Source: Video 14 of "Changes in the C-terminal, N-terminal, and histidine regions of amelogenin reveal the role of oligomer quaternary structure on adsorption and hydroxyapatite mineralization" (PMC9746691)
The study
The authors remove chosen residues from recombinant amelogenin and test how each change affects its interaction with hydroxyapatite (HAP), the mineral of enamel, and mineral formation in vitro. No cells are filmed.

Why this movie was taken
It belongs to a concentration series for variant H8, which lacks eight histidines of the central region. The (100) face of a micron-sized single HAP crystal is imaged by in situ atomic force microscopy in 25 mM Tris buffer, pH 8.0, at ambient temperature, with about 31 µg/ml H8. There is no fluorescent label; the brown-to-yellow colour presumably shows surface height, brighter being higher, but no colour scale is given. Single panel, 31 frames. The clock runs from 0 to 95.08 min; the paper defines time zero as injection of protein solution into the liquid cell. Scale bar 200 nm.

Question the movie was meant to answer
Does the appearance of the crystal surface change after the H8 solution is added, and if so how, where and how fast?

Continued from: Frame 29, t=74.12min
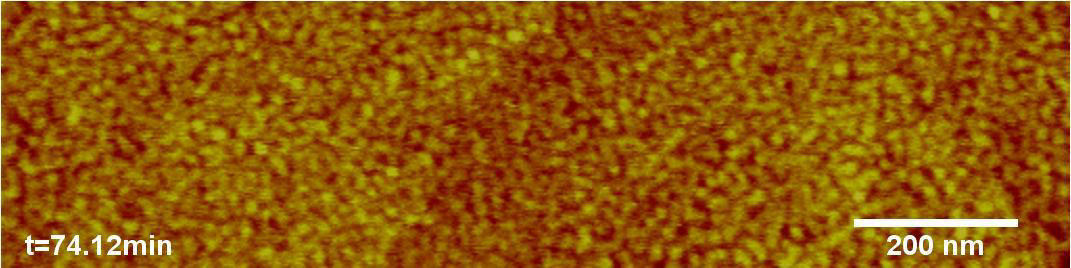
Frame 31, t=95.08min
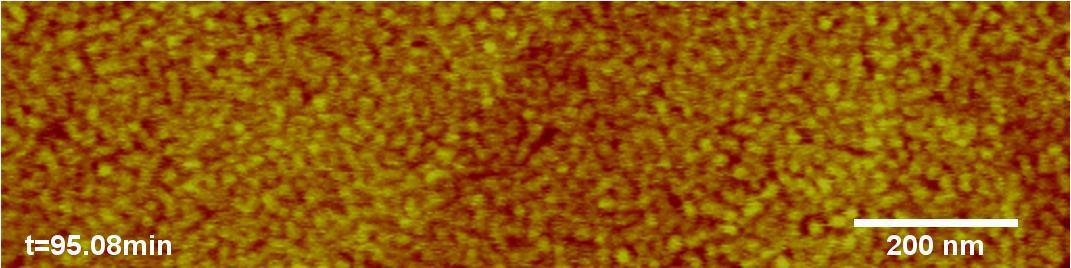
The H8 layer ends the movie at its plateau, still one granular coat more than an hour after filling. Near the left end of the scale bar, a single granule encircled by a narrow gap and a bright granule beside the top of the central low patch keep their places over 21 min after a drift of roughly 15–25 nm. Across the field, about half of the brightest granules can be matched over this time, beyond what chance would give. The encircled granule sits where the last large hole near the bar filled, so that spot has stayed loosely packed. The last two scans are 16 min apart, so unseen replacement remains possible.

Within the central low patch, an oblique gap about 60 nm long has widened since 79.28 min, with a thinner sideways gap at its lower left. It has opened at another late-filling site, one that was bare at 6.83 min and held a small gap for much of the plateau. Several neighbouring clusters may have parted or left there. The oblique crystal step lies more than 100 nm away, so it is not the cause, although a weak binding site is possible. One final scan cannot exclude tip disturbance, especially for the gap along the scan direction.

The main response was therefore early: H8 covered the face within about 10 min, then adjusted locally, with no second layer, broad release or visible mineral growth.

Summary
H8 is a purified amelogenin lacking eight central histidines, and here it meets apatite without cells. At 0 min the (100) face looked bare, with smooth terraces, an oblique step and blocky right-angled steps. The 1.18 min scan caught protein arriving: scattered particles roughly 15–25 nm wide, probably small protein clusters, lay on both sides of the oblique step in the upper part of the field only. By 4.47 min they formed a nearly continuous layer. Remaining holes filled by 6.83–9.75 min, and coverage levelled off by about 12.5 min.

The coat then stayed granular and continuous to 95.08 min, with granules about 20–23 nm apart and no second layer, broad release or visible mineral deposit. Adsorption probably stopped because exposed mineral ran out and, at this concentration, H8 holds to apatite more readily than to its own coat. After allowing for drift, granules and gaps alike largely kept their places between scans. Some single clusters could be followed for 20–35 min, while others shifted or changed shape.

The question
The movie answers clearly that the surface changes, and how fast: the smooth face at 0 min becomes a granular layer, mostly by 4.47 min and nearly completely by 9.75 min. Clusters fill terraces and steps alike. Early unevenness from bottom to top probably reflects filling during an upward scan. The first particles were also sparser toward the right-angled staircase, but that region had nearly caught up by 4.47 min, so no lasting preferred site is shown. Frames from 12.52 to 95.08 min show the plateau. In the same concentration series, bare crystal is still plain after more than 20 min at 8 and 15.6 µg/ml, and taller particles gather on the coat at 63 and 125 µg/ml by about 50 min. At 31 µg/ml H8 therefore fills one coat quickly without building on it.

The answer is partial on how H8 binds. Without a height scale, a single layer is an inference, and cluster size is broadened by the tip. Molecular exchange is invisible, and this movie alone cannot show what the missing histidines change compared with full-length amelogenin.

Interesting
1. The coat seems to settle with age. In the first 20 min of the plateau, the match of the brightest granules falls by half within about 10 min. After about 33 min it falls by only a quarter in 10 min, and close to half can still be matched after 20 min. Gaps last as long as granules, as in a jammed layer. Slow spreading or tighter contacts with apatite could explain this. Granules also stand out about 10% more by 60 min, so improved tip resolution may contribute. Confidence is moderate. Rinsing with protein-free buffer at early and late times, or adding labelled H8, would test release and exchange.

2. The crystal changed little beneath the coat. The low patches match the original oblique step and staircase in place and shape, and the oblique step stayed within about 10 nm relative to the coat throughout the plateau. H8 may pin steps, or the buffer may barely dissolve or grow apatite over this time. Confidence is moderate to high that the steps stayed, but low on why. Imaging bare crystal in the same buffer would test this.

3. The last places to fill stayed weak. A late hole left of the scale bar became a pair of pits and then a granule in a ring-shaped gap. A central one held a small gap for much of 36–72 min and was an oblique gap about 60 nm long at 95.08 min, more than 100 nm from the oblique step. The bare crystal shows no pit at either. Surface chemistry or a packing defect inherited from filling could explain them. Confidence is moderate for the recurrence and low for the final widening, seen in one scan. Removing and re-adding protein on the same face would separate these.

